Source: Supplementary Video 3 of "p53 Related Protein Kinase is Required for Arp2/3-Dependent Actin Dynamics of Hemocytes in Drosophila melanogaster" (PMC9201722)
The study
The authors use RNAi and overexpression in Drosophila hemocytes, the motile immune cells of the fly, to test whether the kinase Prpk has a role in cell shape, actin dynamics and membrane extensions. They compare it with the Arp2/3 complex, which nucleates branched actin, and with small GTPases.

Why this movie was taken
It belongs to a set of live recordings comparing control cells with cells carrying different genetic changes. It shows one representative hemocyte in primary culture from a third-instar larva, plated on glass for 75 min before filming. The cell expresses an RNAi against Prpk together with LifeAct-GFP (Cg-Gal4 driver). LifeAct-GFP labels filamentous actin and is shown in greyscale, brighter where there is more signal. Single panel, confocal, 100x objective, one plane chosen where the membrane extended furthest. Stated interval 8 s, for about 12 min; the printed clock runs from 00:00 to 11:40 (min:s). Scale bar 5 µm.

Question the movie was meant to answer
How do the actin cytoskeleton and the cell edge behave over time in a hemocyte with reduced Prpk?

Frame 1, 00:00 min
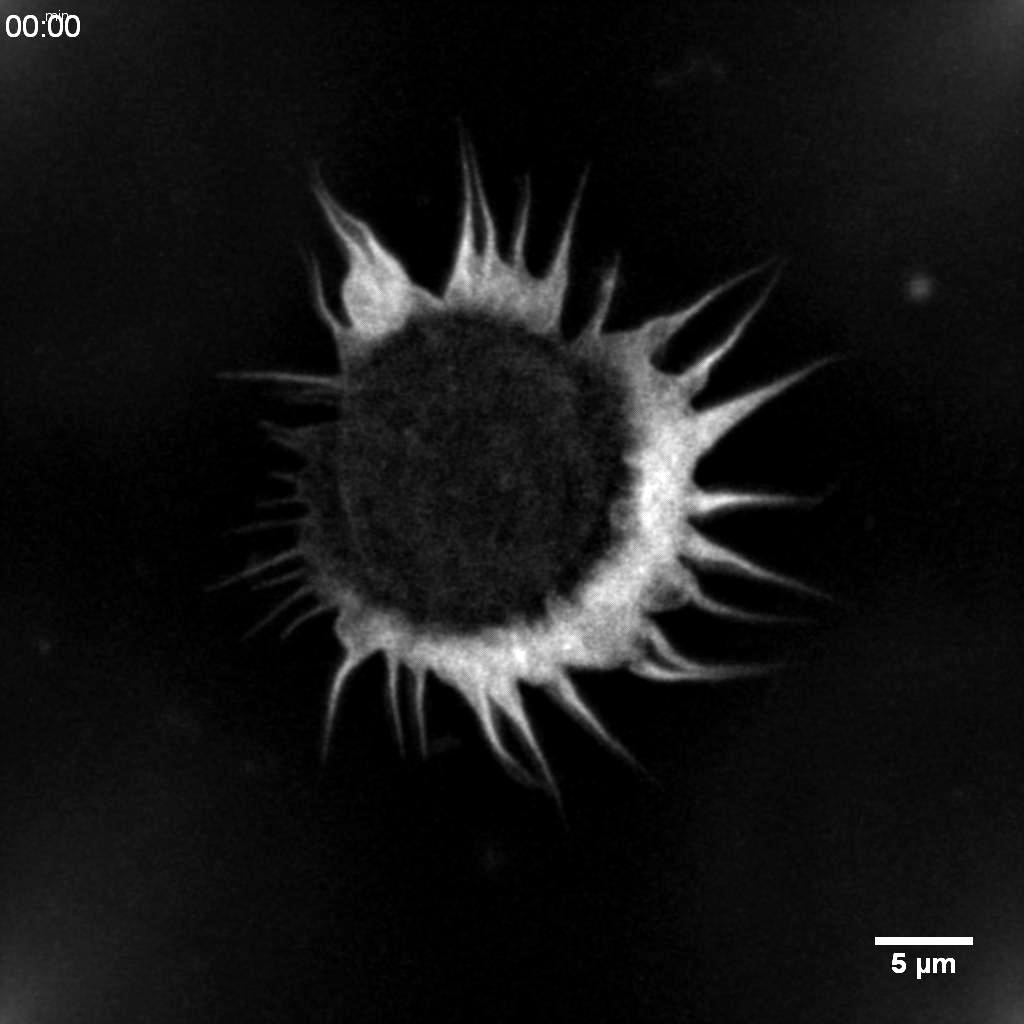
This hemocyte is a fly immune cell whose edge is shaped by actin. In hemocytes generally, SCAR/WAVE-activated Arp2/3 nucleates branched filaments that push out a broad, thin lamellipodium, while parallel bundles build filopodia or rib-like spikes; fly macrophages depleted of WAVE lose that lamellipodium, and loss of the kinase CK1α, which protects WAVE, leaves them stellate (PMC8714073). Retrograde flow, myosin contraction and disassembly return actin toward the cell body, and adhesion to the glass determines how much polymerisation becomes spreading. With Prpk depleted by RNAi, the movie asks whether the kinase influences that balance.

After 75 min on glass, this cell is attached and has extended membrane, but its outline is stellate rather than a continuous, smooth lamella. LifeAct-GFP marks roughly 30 tapering, actin-filled projections, many about 4–8 µm long. Some broaden at the base into small webs, so sheet-like actin is reduced to a narrow rim rather than absent. That rim is polarised: a thick, F-actin-rich crescent runs along one flank, whereas the opposite margin is thin and bears finer spikes. The cell body, which houses the nucleus and organelles, has little F-actin signal in this plane.

Such a shape would fit weak branched-actin protrusion between bundles, but a retracted lamella leaving retraction fibres could look similar. This opening frame is a blend of several time points, so faint doubled tips in it say nothing about the cell. Whether these spikes grow, sweep or merely remain anchored needs the coming frames.

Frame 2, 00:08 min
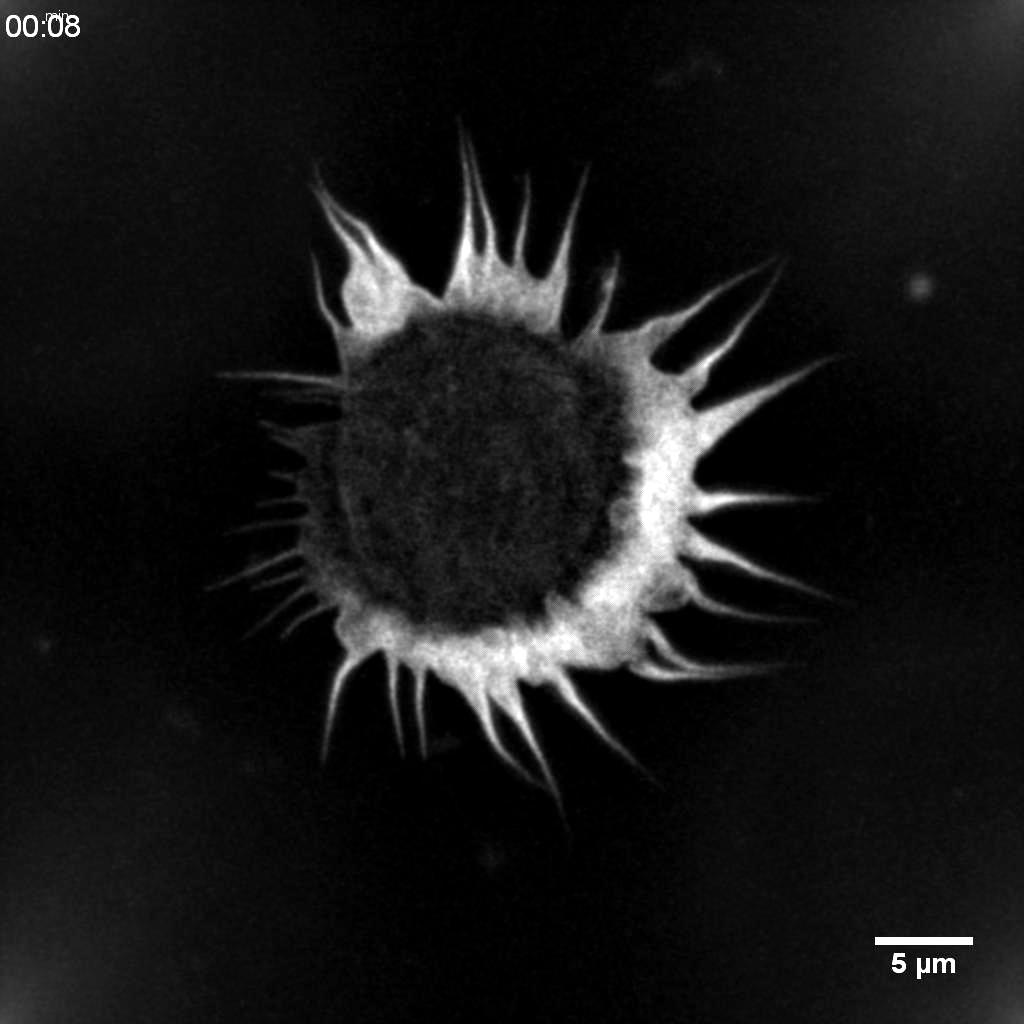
The hemocyte shows no real change over these 8 s: the spikes keep their positions and lengths, the webs between their bases neither fill in nor pull back, and the F-actin-rich crescent stays on the same flank. The rim's gain in LifeAct-GFP signal, roughly a tenth, is not new actin assembly, because smoothing over time has mixed dimmer frames from another part of the recording into the opening one.

The stillness sets only a weak limit. A tip moving at 2 µm/min, a modest rate for filopodia in other cells, would shift by about 0.3 µm in this time, but blending of neighbouring frames would smear such a step, so only fast growth or retraction can be excluded. The projections are probably either anchored to the glass or balanced, with assembly at the tips matched by rearward flow and disassembly; a steady outline cannot separate the two, because actin can turn over inside a stationary spike. Retraction fibres and stable filopodia therefore both remain possible.

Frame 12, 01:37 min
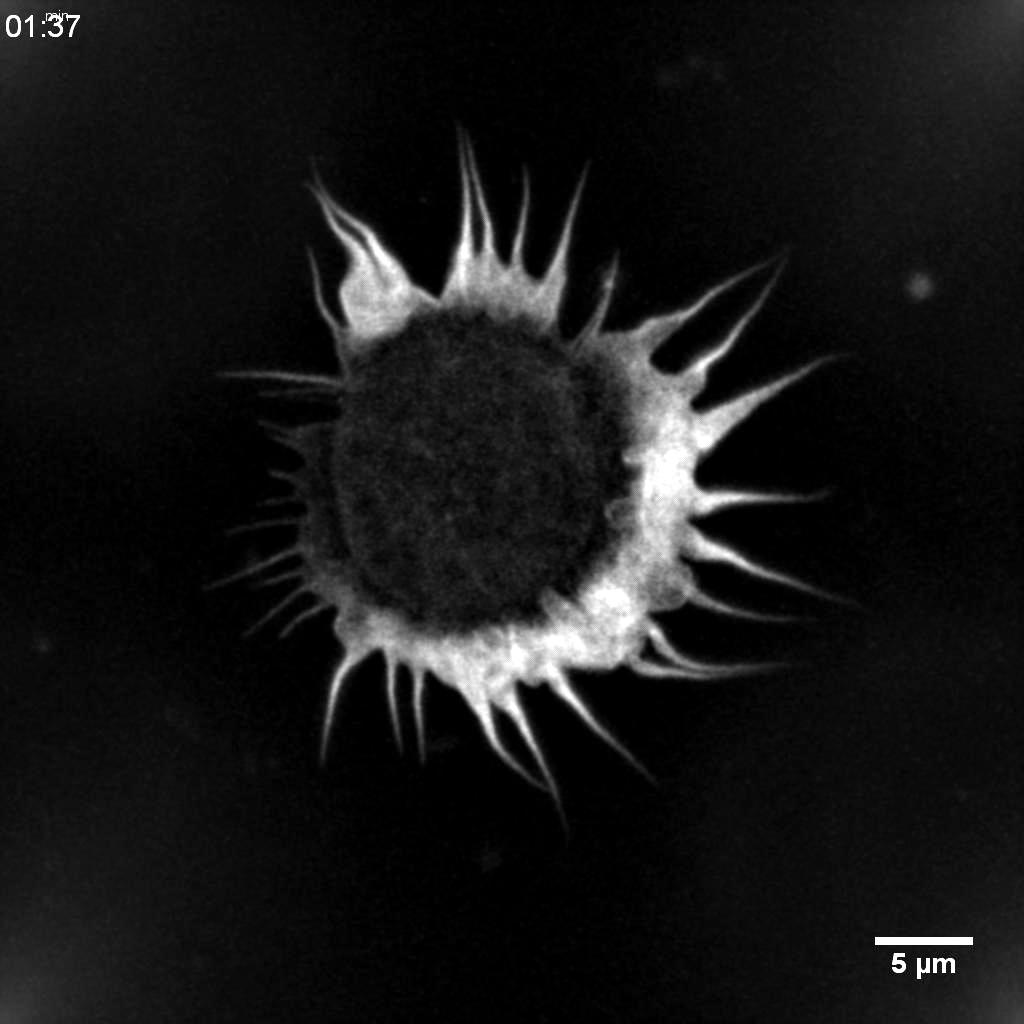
The hemocyte keeps its stellate form but remodels F-actin within its rim, so the stable outline does not mean a frozen cytoskeleton. Along the crescent's inner border, a small bump opens into a loop-like fold, neighbouring finger-like folds sharpen, and LifeAct-GFP concentrates into a patch beside them. These are probably small dorsal ruffles or membrane folds, built by local assembly and contraction; a single plane cannot rule out folds rising into focus. The LifeAct-poor zone between the upper crescent and the cell body also becomes more distinct.

The spikes keep their bases and angles, and the webs do not advance between them. A few tips on the crescent side seem to reach about 0.5–1 µm farther, well under 1 µm/min on average. If real, this slow extension favours filopodium-like bundles over purely passive retraction fibres there, although the tips are faint enough for focus to matter. So actin remains dynamic here without producing a spreading lamella, but only a control cell can tie that to Prpk loss.

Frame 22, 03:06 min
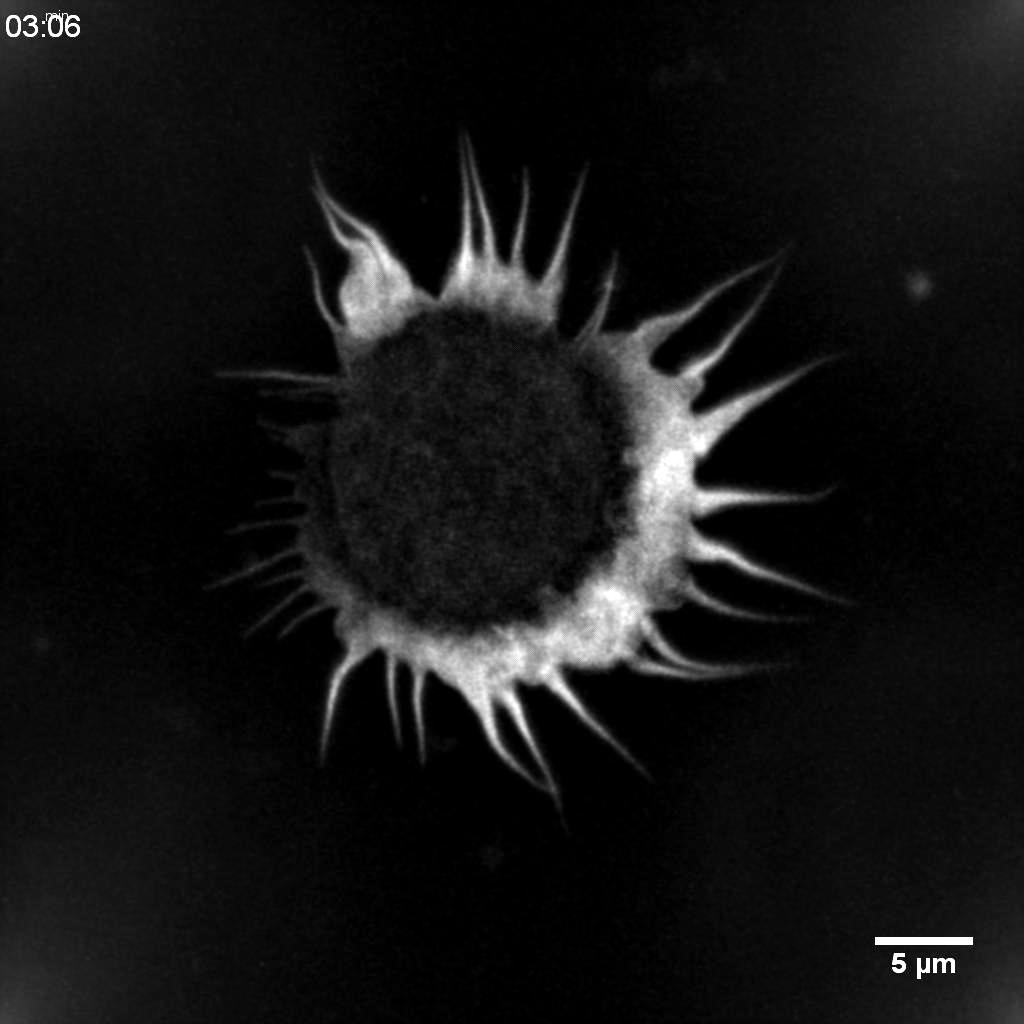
The hemocyte turns over its small actin folds within a few minutes while the spike framework stays put. The loop-like fold on the crescent's inner border fades gradually and the neighbouring finger-like folds lose definition, so they behave more like transient ruffles or membrane folds than fixed structures. Some of this softening could be slight focus drift, because LifeAct-GFP detail weakens across much of the rim. In the web at the bases of the paired spikes, the bundles become harder to trace inward, which probably reflects local reorganisation.

Most tips on the crescent side do not keep advancing, and several look level or slightly shorter. The spike near the crescent's middle is the exception: its tip gains roughly another 0.4 µm and begins to curve off the line of its shaft. That slow, local extension, while neighbouring tips in the same plane stand still or shorten, favours a growing filopodium-like bundle over a focus change. The webs still fail to fill the gaps between spikes. Actin is thus being rearranged in place, with no net gain in spread area, probably because protrusion is weak or balanced by rearward flow and disassembly.

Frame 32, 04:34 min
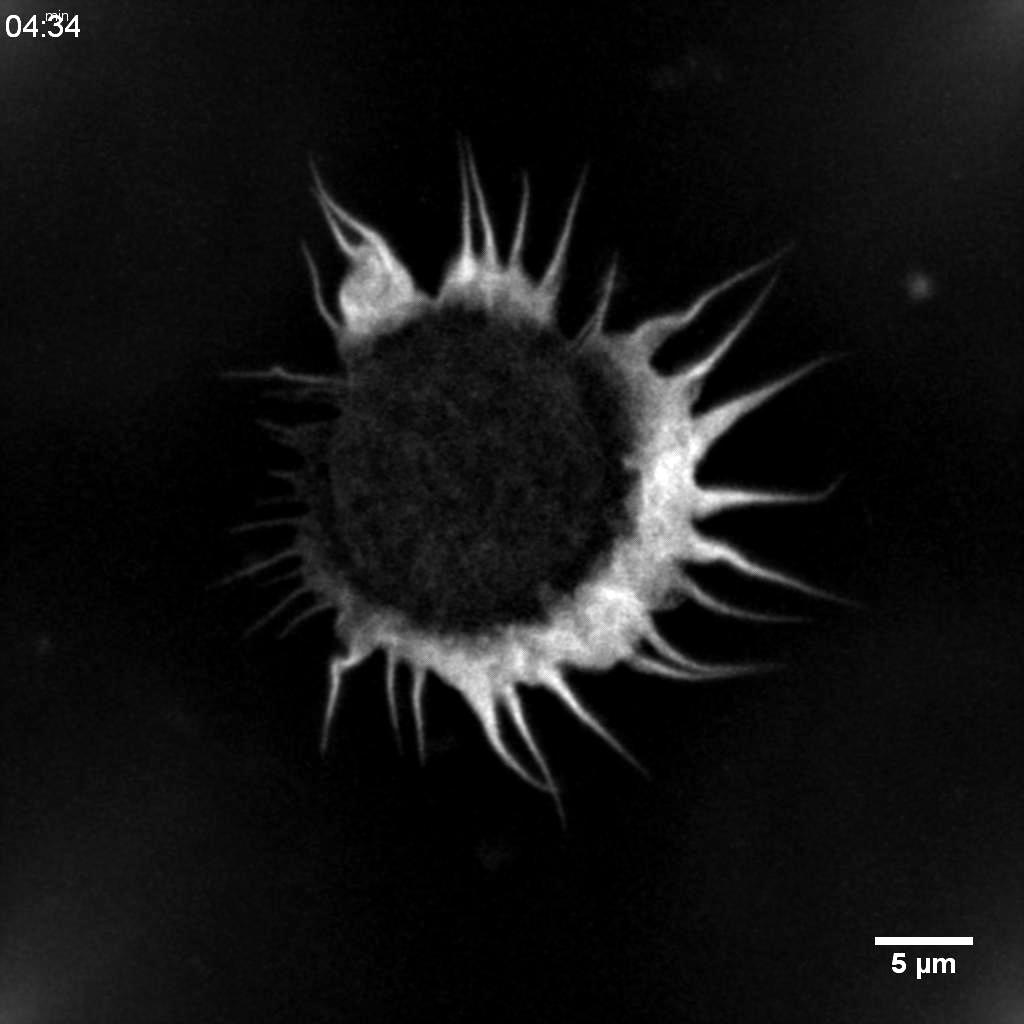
The hemocyte keeps its spike framework for another minute and a half, but some bundles bend near their bases. On the margin next to the crescent's lower end, one spike changes from a smooth curve to a sharp elbow close to the rim, while its outer shaft keeps nearly the same line and its tip draws in by about 0.5 µm. Probably the base of the bundle is shifted or pushed sideways while the shaft is held on the glass; pulling back of the web, or a local adhesion at the elbow, could look the same. A fine spike on the thin margin also gains a small kink midway along its shaft.

The spike near the crescent's middle does the opposite and grows at its end: its tip now turns off at a clear angle and reaches about 1.5 µm farther than at the start, a rate of only 0.3–0.4 µm/min. Some bundles here are therefore growing filopodia rather than passive retraction fibres.

The rounded bulge at the base of the paired crescent-side spikes flattens, and the remaining inner loop fades, so small membrane folds keep resolving without becoming a lamella. Tip growth and base bending thus go on together in different spikes, with no spreading between them.

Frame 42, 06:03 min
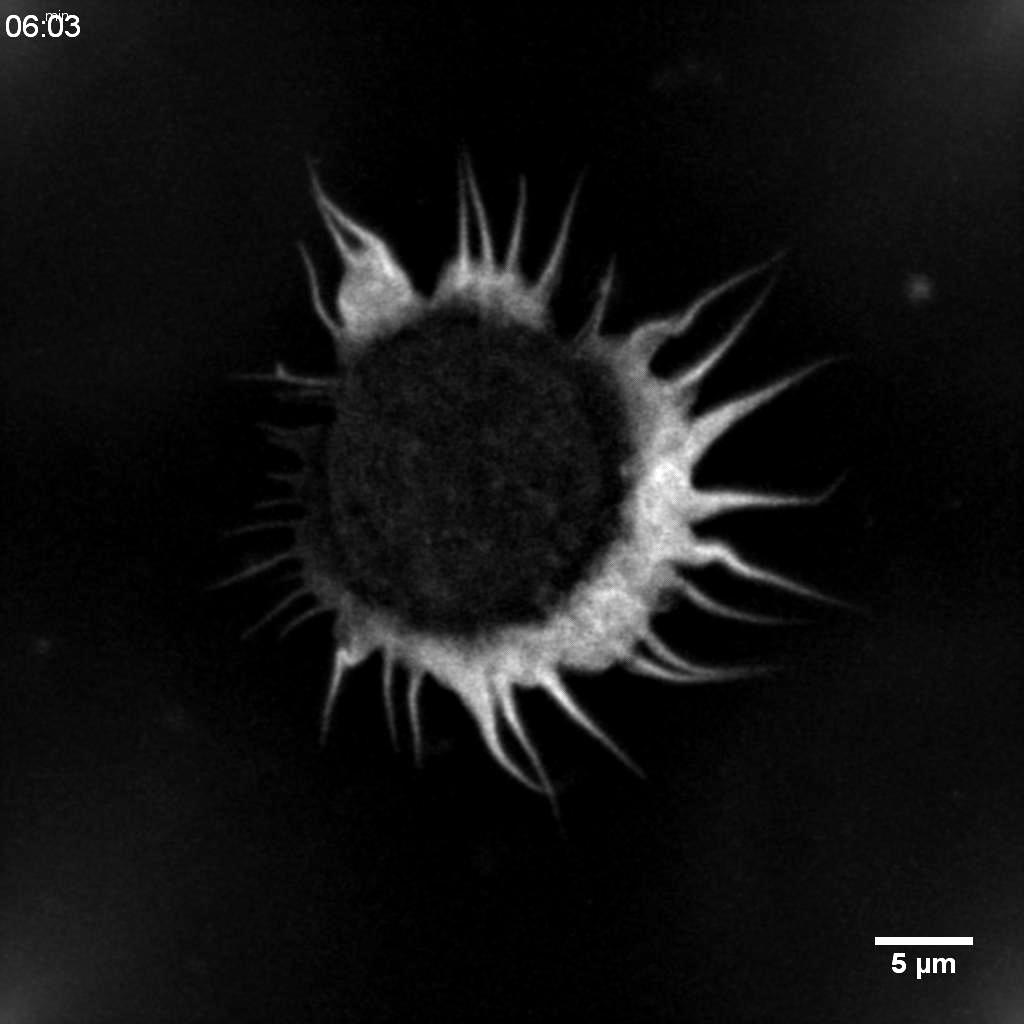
The hemocyte is still not spreading, but individual actin bundles both grow and buckle. In the pair of spikes at the crescent's lower part, whose tips met before, the bowed spike pushes its tip across its neighbour as a thin LifeAct-positive thread that lengthens from about 0.5 to 2 µm, close to 1 µm/min. A bundle that crosses another and keeps extending is probably a growing filopodium, not a fibre left behind by retraction.

Other bundles bend more sharply. The elbowed spike beside the crescent's lower end has its bend drawn up against the rim as a compact, F-actin-rich knob, and its tip lies roughly 0.5 µm nearer the cell. The kink on the fine thin-margin spike sharpens into a spur almost 1 µm long, while the shaft beyond it fades. Two crescent-side spikes also curve more tightly at their bases.

Simple pulling by the rim should straighten a tip-anchored spike, so sideways shift of the base or buckling of a bundle pushed inward is more likely. LifeAct-GFP cannot reveal these forces directly. The small folds on the crescent's inner border soften further; overall dimming, perhaps from bleaching, prevents reading this as net actin loss.

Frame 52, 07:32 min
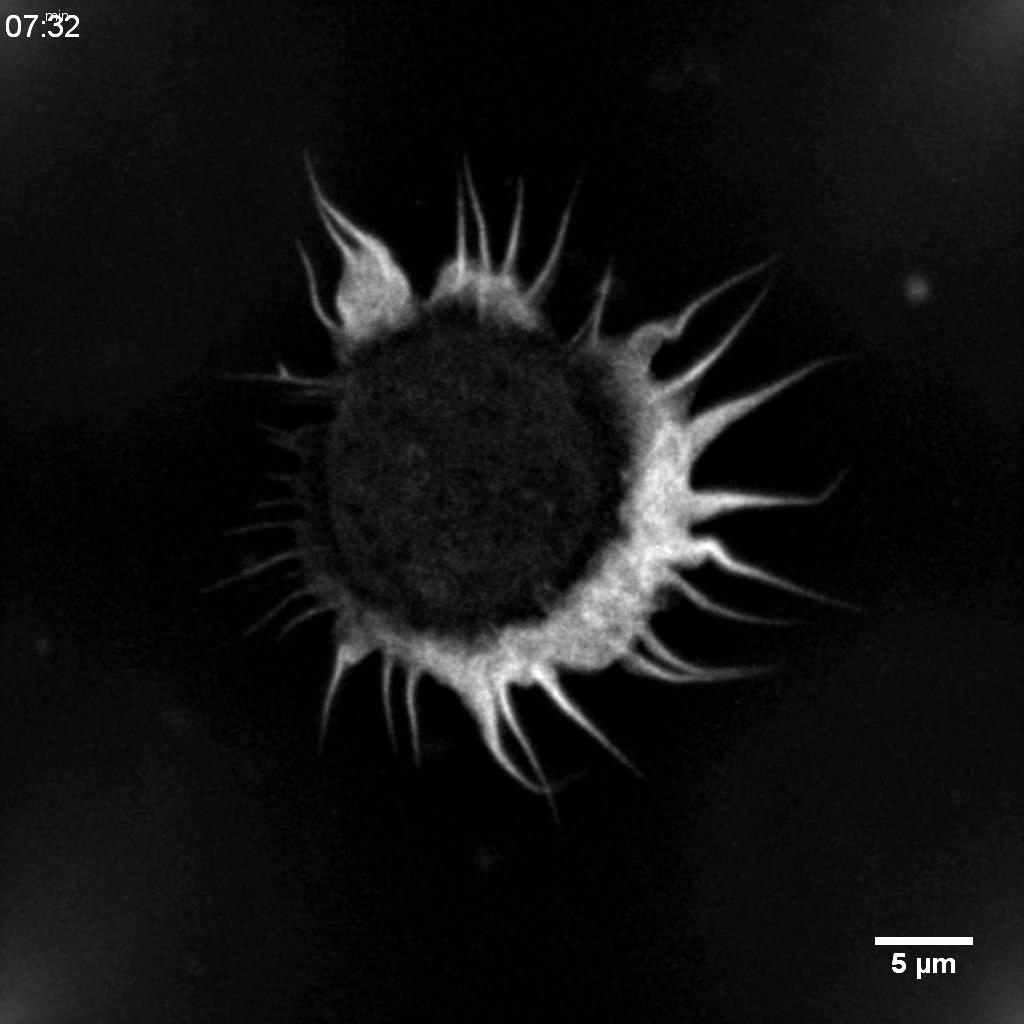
The hemocyte continues to rearrange F-actin within its rim without extending a lamella. The separate LifeAct-rich patches along the crescent blend into a more even band, while a small loop-like fold appears faintly at its inner border and loses definition again within about half a minute. Local assembly and disassembly, or brief folding of the membrane through the plane, could produce this; an evener signal does not by itself mean more actin.

Two crescent-side bundles hold tighter bends at their bases while their outer shafts stay nearly still, again suggesting strain or buckling near the rim. The knob on the elbowed spike beside the crescent's lower end softens into the rim, as if the bent piece of bundle were being taken up by it, and the spike's tip comes most of the way back out. The spur on the fine thin-margin spike persists.

The tip that crossed its neighbour keeps its new length of about 2 µm, so its burst of growth has largely stopped without being reversed. The spike framework persists, with webs still failing to bridge the gaps.

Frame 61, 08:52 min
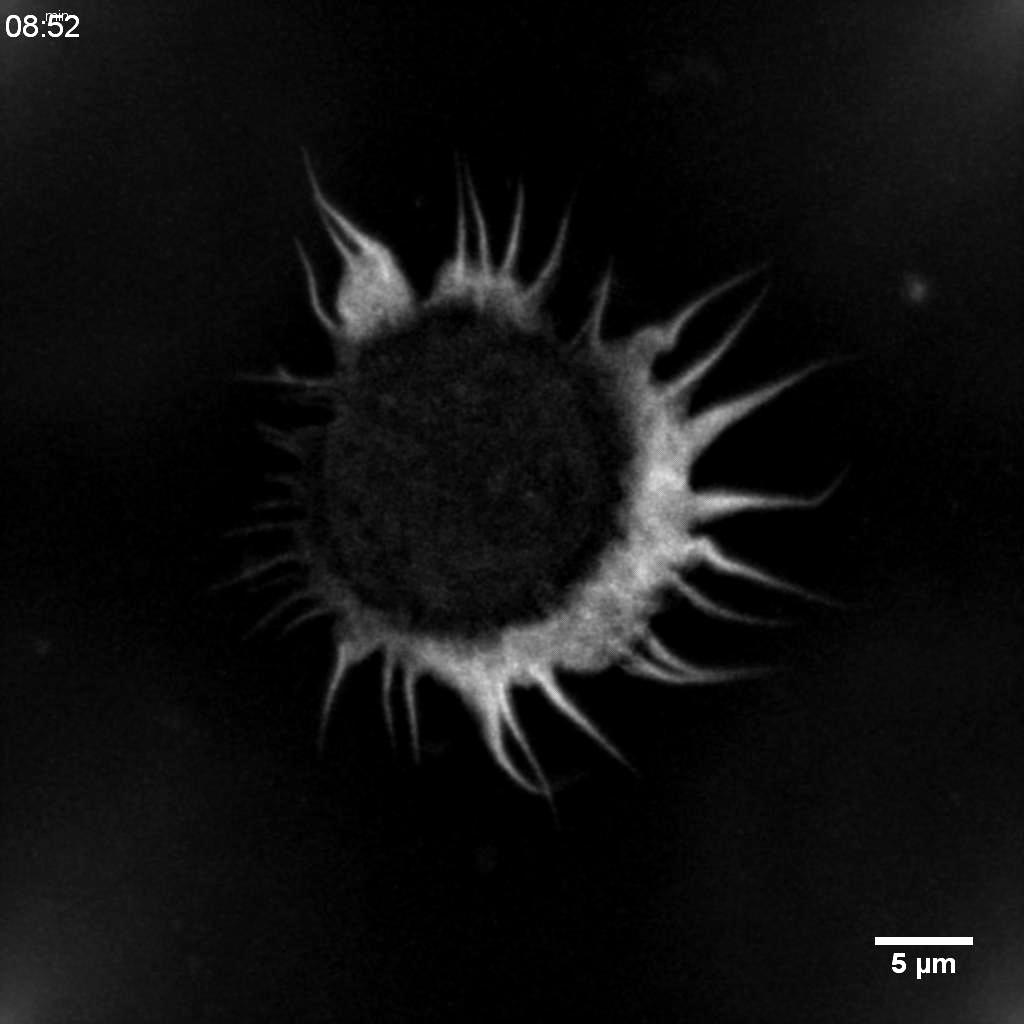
The hemocyte still keeps its spike framework and does not spread; what changes is where the bent bundles meet the rim. The bends are not released but carried inward. On the bundle farther along the crescent, the corner moves about 0.5 µm toward the rim in 80 s at almost the same angle, and the kink of the hooked spike slides a few tenths of a micrometre toward its basal web, which rounds up to meet it. The outer shafts keep nearly their old lines. A bend that travels toward the cell at roughly 0.3–0.4 µm/min would fit slow rearward transport of the bundle, or withdrawal of the rim dragging its attachments; LifeAct-GFP alone does not show which.

Near the crescent's lower part, the fused base of a spike group resolves into separate strands, probably by local unbundling or slight withdrawal of the membrane between them. The spur on the fine thin-margin spike is still present.

The faint loop on the inner border disappears without a successor. Several tips seem up to about 1 µm shorter, but the whole cell dims steadily, so bleaching or focus could hide their ends.

